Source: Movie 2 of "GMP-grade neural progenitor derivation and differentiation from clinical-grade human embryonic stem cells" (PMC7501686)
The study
The authors adapt research-grade protocols to reagents suitable for clinical use (GMP-grade), to derive, maintain and differentiate long-term neuroepithelial stem cells (lt-NES, a neural progenitor) from human embryonic stem cell lines.

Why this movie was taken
It is part of the characterisation of established lt-NES under GMP maintenance conditions. Such cultures are grown on a laminin 521 coating in N2 medium with the growth factors EGF and FGF, and are passaged with Accutase. The movie is a single field of unlabelled cells in grey-scale, apparently phase contrast; there are no fluorescent markers and no separate panels. The black bands at left and right are empty borders. The line filmed is not stated; it is probably one of the two derived from clinical-grade embryonic stem cells (NES7 or NES8), but this is unsure. No clock or scale bar is visible in the supplied frames, and the frame interval and total duration are not given.

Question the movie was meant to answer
How do the number, shape and arrangement of lt-NES cells behave over time in GMP-grade maintenance culture?

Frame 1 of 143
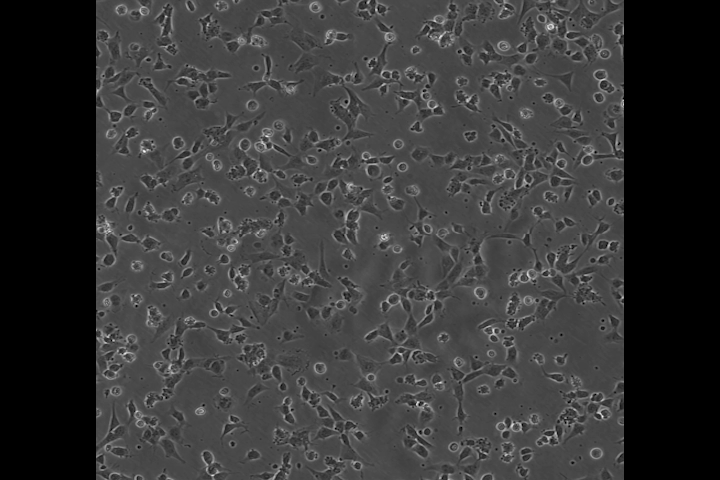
These are long-term neuroepithelial stem cells, human neural progenitors that divide in response to EGF and FGF and grip the laminin 521 coating through integrins. Other lt-NES lines grow as small rosettes with the tight-junction protein ZO-1 on the inner, apical side (PMC3260177), an echo of the neural tube; related human neural progenitors also hold together through N-cadherin (PMC7593581). The movie asks whether clinical-grade conditions let them multiply and organise in this way.

The culture is sparse and still settling, probably soon after Accutase passaging, which cuts cells loose from one another and from the substrate. Many cells have already attached and polymerised actin into protrusions: they lie flat and dark, spindle-shaped or triangular, and some touch end to end in short chains, so contacts are re-forming or survived passaging. Others are round with a bright phase halo, meaning they stand tall and are weakly attached; these could be cells yet to spread, cells rounded for mitosis or dying cells, and one frame cannot separate them. Knobbly, granular clusters and small dark particles suggest blebbing cells and fragments, probably a toll of dissociation. Wide stretches of laminin remain bare, leaving room to migrate and divide, and I see no clear rosette yet.

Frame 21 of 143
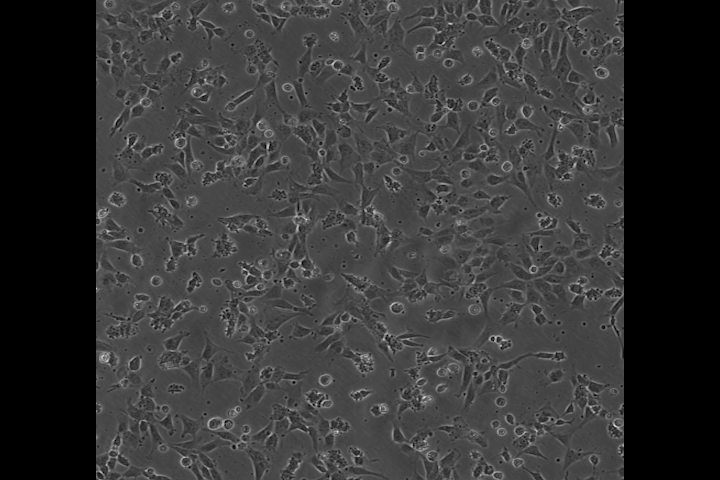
The progenitors are shifting from settling to spreading and migrating. More cells now lie flat, as polygons or long spindles, and fewer stand round with a bright halo, as expected when integrins engage laminin 521 and actin pushes the membrane outward. Bare laminin shrinks from about a quarter of the field to a fifth. The movie holds each picture for four or five frames, so this interval contains only five separate views. Neighbourhoods are so reshuffled from one view to the next that few cells can be followed; the cells are clearly motile, but with no clock their speed cannot be read.

Contacts are broadening too. Short chains have given way in places to loose patches of flat, abutting cells, especially right of centre, probably stabilised by cadherin adhesion, yet bare laminin remains and no rosette is evident. The extra cover may include new daughters, but spreading alone could produce much of it, and I cannot identify a clear division.

I would soften my first reading of the knobbly clusters: many persist, and some elongate or merge with spread cells, so they may include living cells carrying debris or vesicles, perhaps even engulfing dead neighbours, rather than only dying cells.

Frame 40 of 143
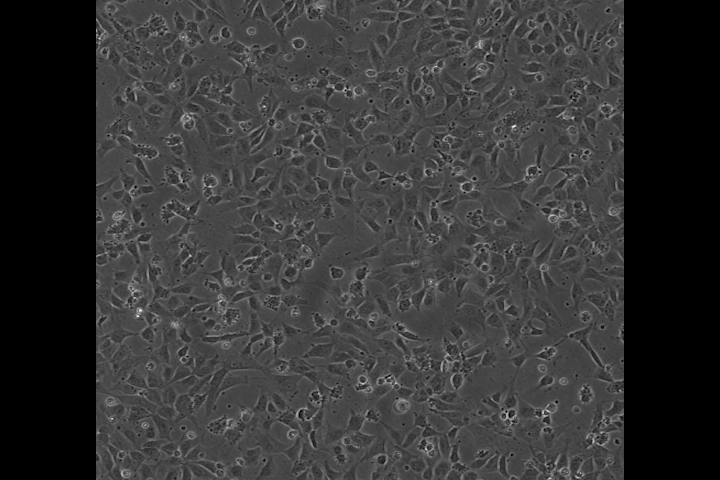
The progenitors are closing up into a nearly continuous but loose layer, and cell number is now probably rising. Small polygonal cells abut across much of the field, and bare laminin has shrunk on nearly all sides. The cells do not look larger as they cover more ground, so spreading alone no longer explains the gain. EGF- and FGF-driven division is the likeliest source, although settling cells and immigration from outside the field could add to it. Some rounded cells sit in pairs, compatible with recent mitosis, but I cannot follow one through division.

The large gap on the left narrows gradually as flat cells advance from its right side, keeping contact with neighbours as they go, probably through cadherin junctions. The knobbly clusters look fewer and flatter. Some change shape and extend tapered processes, which supports live, motile cells among them, though dying cells and debris may remain. Contacts still rearrange, and I see no convincing rosette.

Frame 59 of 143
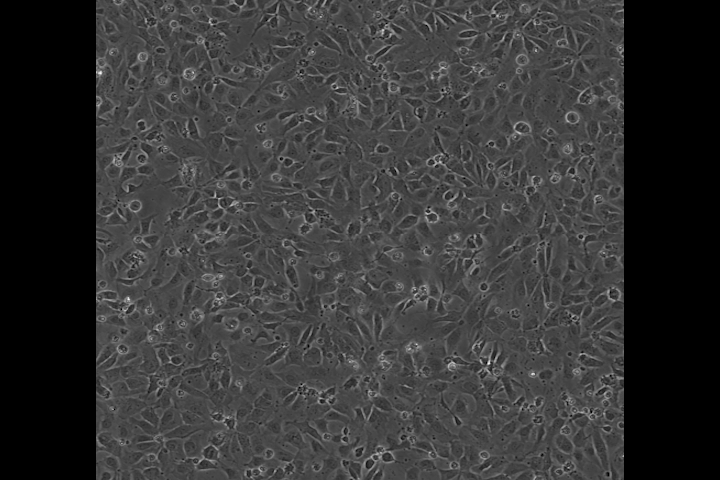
The progenitors are beginning to organise as a neuroepithelium as well as fill space. In several places, including the upper right and right of centre, tapered cells now point their narrow ends at a shared focus, like spokes. One loose array of long spindles, well to the right of centre, keeps its focus through most of the interval while its member cells change, so it is more than a chance crossing of migrating cells. A separate fan of tapered cells takes shape just above and left of it at the end. I read these as early rosette-like groups. In other human neural progenitors, rosettes arise as apical ends constrict around foci carrying ZO-1 and active myosin (PMC7593581); here polarity is unproven, and cells pulling on a common adhesion point could look similar.

Cells have also occupied most of the bare laminin at lower right, leaving only small gaps in the layer. Small cells pack this larger area, which strengthens the case for proliferation. Large, smooth round cells are mitotic candidates, though I cannot follow one dividing. Knobbly clusters have become scarcer, probably by dispersing, spreading or being cleared.

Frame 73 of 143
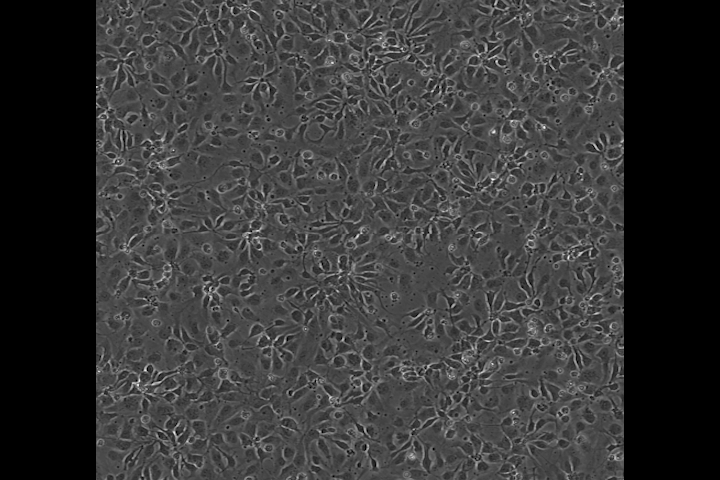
The progenitors are now converting a loose sheet into many rosette-like groups, so adhesion between cells increasingly sets the pattern. The interval opens with a break: the field jumps by part of a cell width, outlines sharpen, and long spindles give way to compact polygons within one step, so the culture may have been handled, or time passed, between pictures. The spindle array right of centre does not survive this step. The fan just above it does, and keeps its focus to the end of the interval. Slender teardrop cells then gather around foci across much of the field, including a large cluster near the centre and one close to the lower left edge, which hold while cells around them shift. This favours real adhesive centres over chance crossings, probably cadherin junctions tensed by actomyosin, although apical polarity remains unproven.

Gathering also has a cost in coverage: right of centre, a small gap opens as cells draw into neighbouring clusters, so the layer is not simply closing. Cells there probably pull harder on each other than on laminin, though local detachment could contribute. Narrower, more crowded cells fit continued division, but cell narrowing and sharper outlines would also look like this. Long thin processes are probably progenitor extensions; early neurites cannot be excluded.

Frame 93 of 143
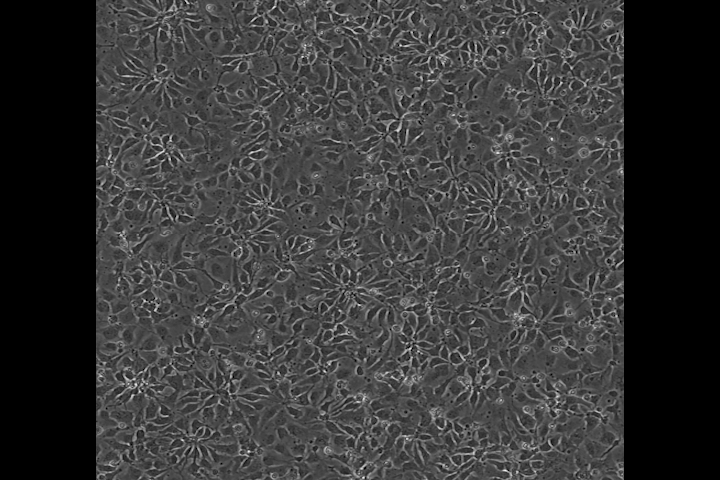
The progenitors are stabilising larger rosette-like groups while smaller ones turn over. The central cluster keeps its focus throughout and becomes more regular, with slender cells radiating all the way round it. Groups right of centre and at lower left also last, and broad new arrays appear along the lower left. By contrast, small arrays beside the former gap lose their shape early on, while another array in that area forms abruptly near the end. Probably a centre with many cadherin contacts survives the departure of a few cells, whereas a small one falls apart; ZO-1 and apical polarity still cannot be judged here.

The gap right of centre has filled, so its widening was a temporary imbalance of pull, not lasting loss of cover. Cells have closed it while packing more densely across most of the field, which strengthens the case for proliferation, though immigration may contribute and I cannot follow a division. Flatter cells persist between groups, so organisation remains uneven.

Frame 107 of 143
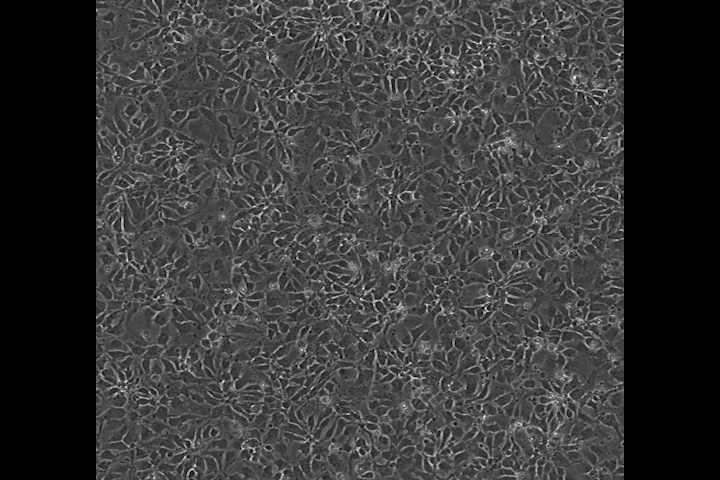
The progenitors keep remodelling their rosette-like groups as they crowd, mostly by trading cells around foci that stay in place. The central cluster, so regular before, loses its even spokes step by step: it ends lopsided, with cells on one side still converging on its hub and short, crowded cells on the other. The large array at upper left loses many of its long spokes and shrinks, yet a few stout cells still meet at its focus. A focus therefore seems able to outlast many of the cells around it.

Meanwhile, the array right of centre keeps its focus, drifts slightly and gains spokes all the way round; a large array assembles near the top, and another consolidates at lower right. Probably cadherin-based centres compete for the same cells: as neighbours pull, or as cells round up to divide, contacts shift between foci. Apparent loosening could also partly reflect cells tilting or stacking, which phase contrast resolves poorly.

Small polygonal and teardrop cells now fill more of the layer, consistent with continued EGF- and FGF-driven growth, although I cannot trace a division. Broad, flat cells persist between groups; whether they are progenitors yet to join or a different cell state is unclear.

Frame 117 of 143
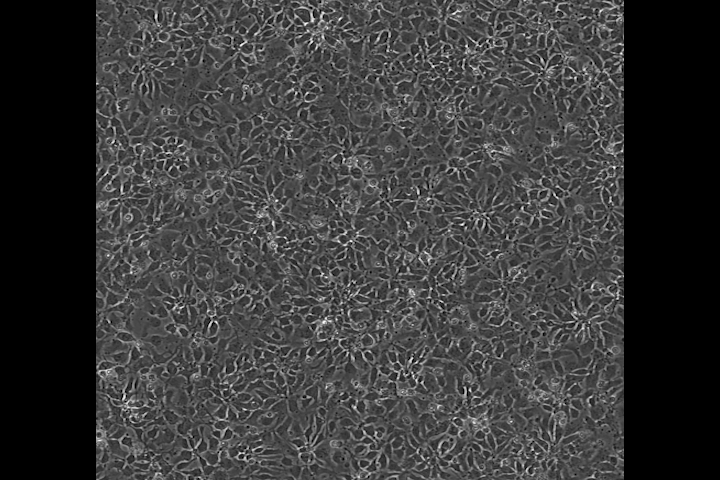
The progenitors keep renewing their rosette-like groups at several sites, so organisation persists while individual groups change. The array right of centre holds its focus with only slight drift, and the one near the top tightens, its cells shorter and more crowded. Below centre, a loose group gains clearer spokes by mid-interval and ends with stout, tapered cells around a compact hub. By contrast, the lower-right group I called consolidating survives to mid-interval, then loses its radial order, while another distinct array appears above it toward the right edge.

Some groups, such as one at the left, now resemble clusters of short petals, not long spokes. Probably crowding shortens the cells' footprints and makes them stand taller around cadherin-rich centres, as in pseudostratified neuroepithelium, though focus or cell tilt could mimic this. Packing remains compatible with proliferation, without a traceable division. Broad, flat cells still separate groups, so the culture has not become uniformly rosetted.

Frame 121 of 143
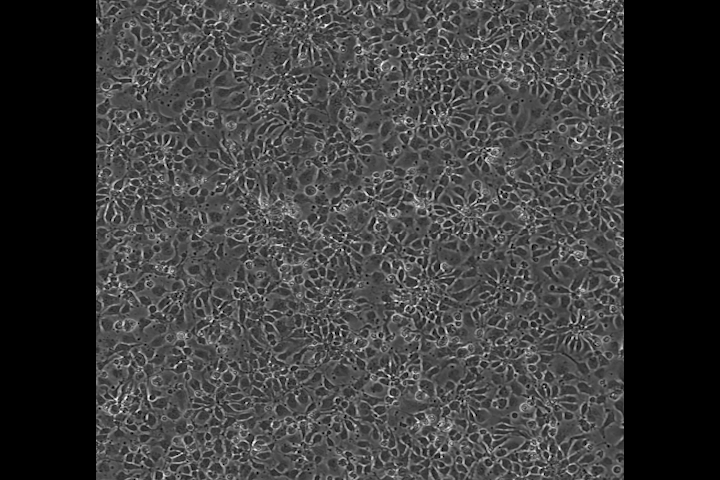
The progenitors are drawing tighter around some foci while thinning out between them. An array forms just right of and below the centre, where cells previously lay mostly in loose parallel strands, and a lane of broad, flat cells now separates it from the cluster to its left. Cells at each focus probably pull neighbours inward through cadherin contacts and actomyosin, stretching those left between. The right-of-centre array and the one near the right edge survive, and at lower right the group that had lost its order shows spokes around its focus again. The one below centre keeps its hub but loses several stout spokes.

Small round cells with halos look more numerous, some in pairs. They could be entering or leaving mitosis, consistent with growth-factor-driven division, but detaching or dying cells look similar, and cells also round up briefly when a culture is disturbed. A disturbance is plausible: surviving foci and fixed particles all move the same way together and the background brightens, as if the dish was repositioned or its medium changed. The interval is a single step between two pictures, so I would not infer sudden acceleration.

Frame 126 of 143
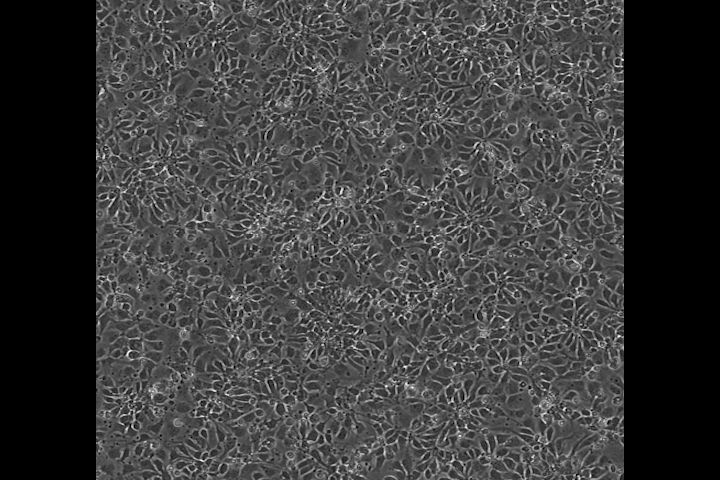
The progenitors are strengthening some rosette-like groups while others dissolve, so foci still exchange cells late in the culture. Upper left of centre, a partial fan becomes a broad, nearly complete array of slender teardrop cells around one hub, while the radial fan just above it gives way to flatter cells. The right-of-centre array keeps its focus and gains more even spokes. By contrast, the array that had just formed right of and below the centre loosens into short, mixed cells, so it was short-lived. Probably cadherin contacts and actomyosin tension recruit cells into one focus at a neighbour's expense, though apical polarity remains unproven.

Small round haloed cells are modestly scarcer, so the earlier rise is already easing. Some probably flattened back into the layer, as daughters do after mitosis or cells do after a brief disturbance, but dying cells could also have floated away. Packing stays dense, with broad, flat cells still between groups.

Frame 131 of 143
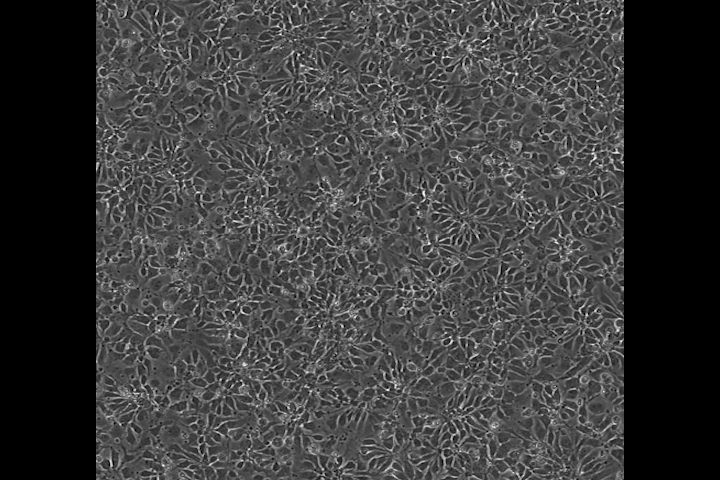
The progenitors are keeping several rosette-like groups while redistributing cells around the others. The right-of-centre array holds its focus and becomes fuller, with slender cells now spaced almost evenly around it, and the array upper left of centre also lasts. Just below that one, a ragged, crowded patch sharpens into a compact radial group, and the top array gains longer spokes. Below centre, by contrast, two neighbouring groups lose their separation: cells still converge on the upper one, while those below lie more obliquely, so the groups may have merged or the lower one may have come apart.

Flat territory moves too. On the left, small polygonal cells occupy part of a lane of broad, flat cells, while another flat area opens below it as cells gather around nearby foci. This suggests that local pull, probably through cadherin contacts, sets where the layer thins. Haloed round cells become scarcer still, but without a traceable division I cannot infer slower proliferation.

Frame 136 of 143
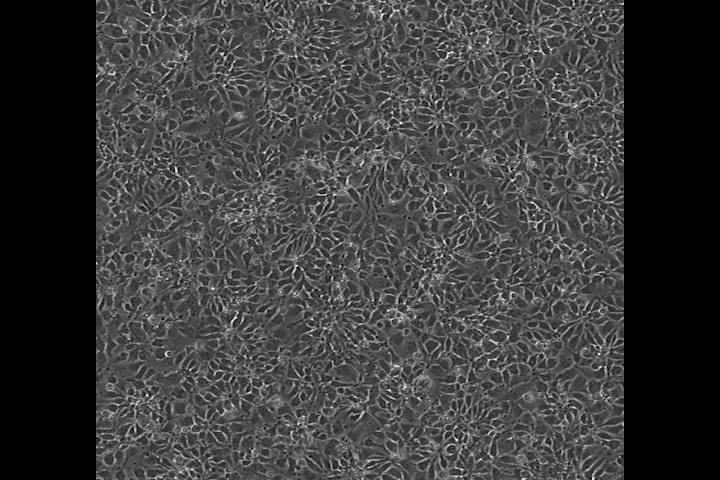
The progenitors are shifting cells between rosette-like groups again, and even the longest-lived one is not fixed. The right-of-centre array still has a recognisable focus, but it loses its even ring of slender cells and becomes looser and lopsided. Left of centre, where short polygonal cells were crowded, a new array now has long tapered cells converging on one hub, most densely below it. The compact group just up and left of this falls back to a ragged, crowded patch, so its sharpening was brief. The top and lower-right arrays persist.

Between the new array and the right-of-centre one, the layer thins into broad, flat cells, and a bundle of very slender, parallel cells or processes runs into that area. Opposing pull through cadherin contacts and actomyosin probably stretches them, though migrating cells or early neurites could look similar. Haloed round cells remain few and packing stays dense, so I cannot judge any change in proliferation.

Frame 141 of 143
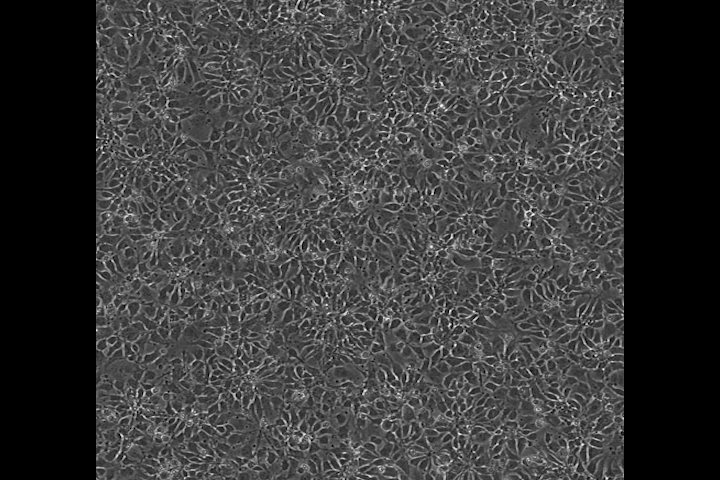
The progenitors are dissolving one focus and refilling the thinned area beside it, so the culture nears the movie's end dense but still rearranging. The recent array left of centre loses its hub, leaving short, crowded cells and a few elongated ones lying roughly parallel. The slender bundle beside it is no longer recognisable, and small polygonal cells now occupy much of that flat area. This weakens the early-neurite reading and fits temporarily stretched or migrating progenitors. Probably cells relaxed back once cadherin-based pull toward the hub eased, though division may also have helped fill the space.

Elsewhere, cells gather into clearer radial groups above centre and at lower left, and the right-of-centre array keeps its focus. A flat patch opens just to its right, next to a small cluster of bright, rounded cells that could be mitotic, detaching or dying. Rosette-like organisation therefore persists across the population, while individual groups turn over; apical polarity remains unproven.

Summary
Human neural progenitors attach to laminin 521 through integrins and divide in response to EGF and FGF; other lt-NES lines form rosettes with ZO-1 on the apical side (PMC3260177). No clock is shown, so times are frame numbers, and the 143 frames hold only 30 separate pictures. At frame 1 the cells were sparse, many of them round or in knobbly clusters, probably recovering from passaging. By frame 21 they had spread and were migrating, and by frame 40 they formed a nearly continuous loose layer. By frame 59 tapered cells converged on shared foci. After a break just past frame 59, when the field shifted and outlines sharpened, such groups multiplied through frame 73 as cells became narrower and more crowded. From frame 93 to frame 141 groups gained and lost cells while packing stayed dense. Small arrays came and went, but several foci lasted: one right of centre from frame 59, one near the lower left edge from about frame 69, and one near the top from about frame 102, all to frame 141. Probably adhesion and actomyosin tension gather cells, and neighbouring foci compete for them, leaving broad, flat cells between groups.

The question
The movie answers partly. Cell number clearly rises, roughly three- to fourfold in sample areas between frames 1 and 141, while bare laminin falls from about a quarter of the field to almost none. Division is the likeliest cause, but I could not trace one, and settling or immigration may contribute. Other lt-NES lines double every 24 to 30 hours (PMC3260177); at that rate the rise would take about two days, putting successive pictures one to two hours apart, long enough to miss most mitoses. Shape changes from round, triangular or spindle-like (frame 1) to flat polygons (frame 40) and slender teardrops (frames 73 to 141). Arrangement changes from single cells and chains to many rosette-like groups, some lasting and some brief (frames 59, 93, 107, 126, 141). The movie gives no measured growth rate and does not prove progenitor identity or apical polarity. Without a comparison culture, it cannot credit these behaviours to GMP reagents.

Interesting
1. Rosette-like foci differ in lifetime. The right-of-centre and lower-left foci outlast constant changes in the cells around them, and the central and upper-left groups shrink or turn lopsided by frame 107 without losing their hubs, whereas the array right of and below the centre at frame 121 has loosened by frame 126. Junction organisation or tension may decide survival; the difference is fairly certain, the cause a guess. In other progenitors, inhibiting ROCK started more rosettes but weakened their radial order (PMC7593581). Live ZO-1 and N-cadherin reporters with sparse nuclear labels, with and without mild myosin inhibition, would test it.

2. Broad, flat cells persist between groups through frame 141. They could be stretched progenitors or a distinct, perhaps differentiating, state. Some flat areas refill, favouring stretching, with moderate confidence. Lineage tracing followed by SOX2, PAX6 and differentiation-marker staining would separate these.

3. Knobbly clusters, common at frame 1, become scarce by frame 59. Stressed cells may recover, or neighbours may engulf dead ones. The decline is clear, the fate uncertain, and drifting away is possible. Live caspase and membrane-integrity dyes, plus a pH-sensitive engulfment label, would tell.

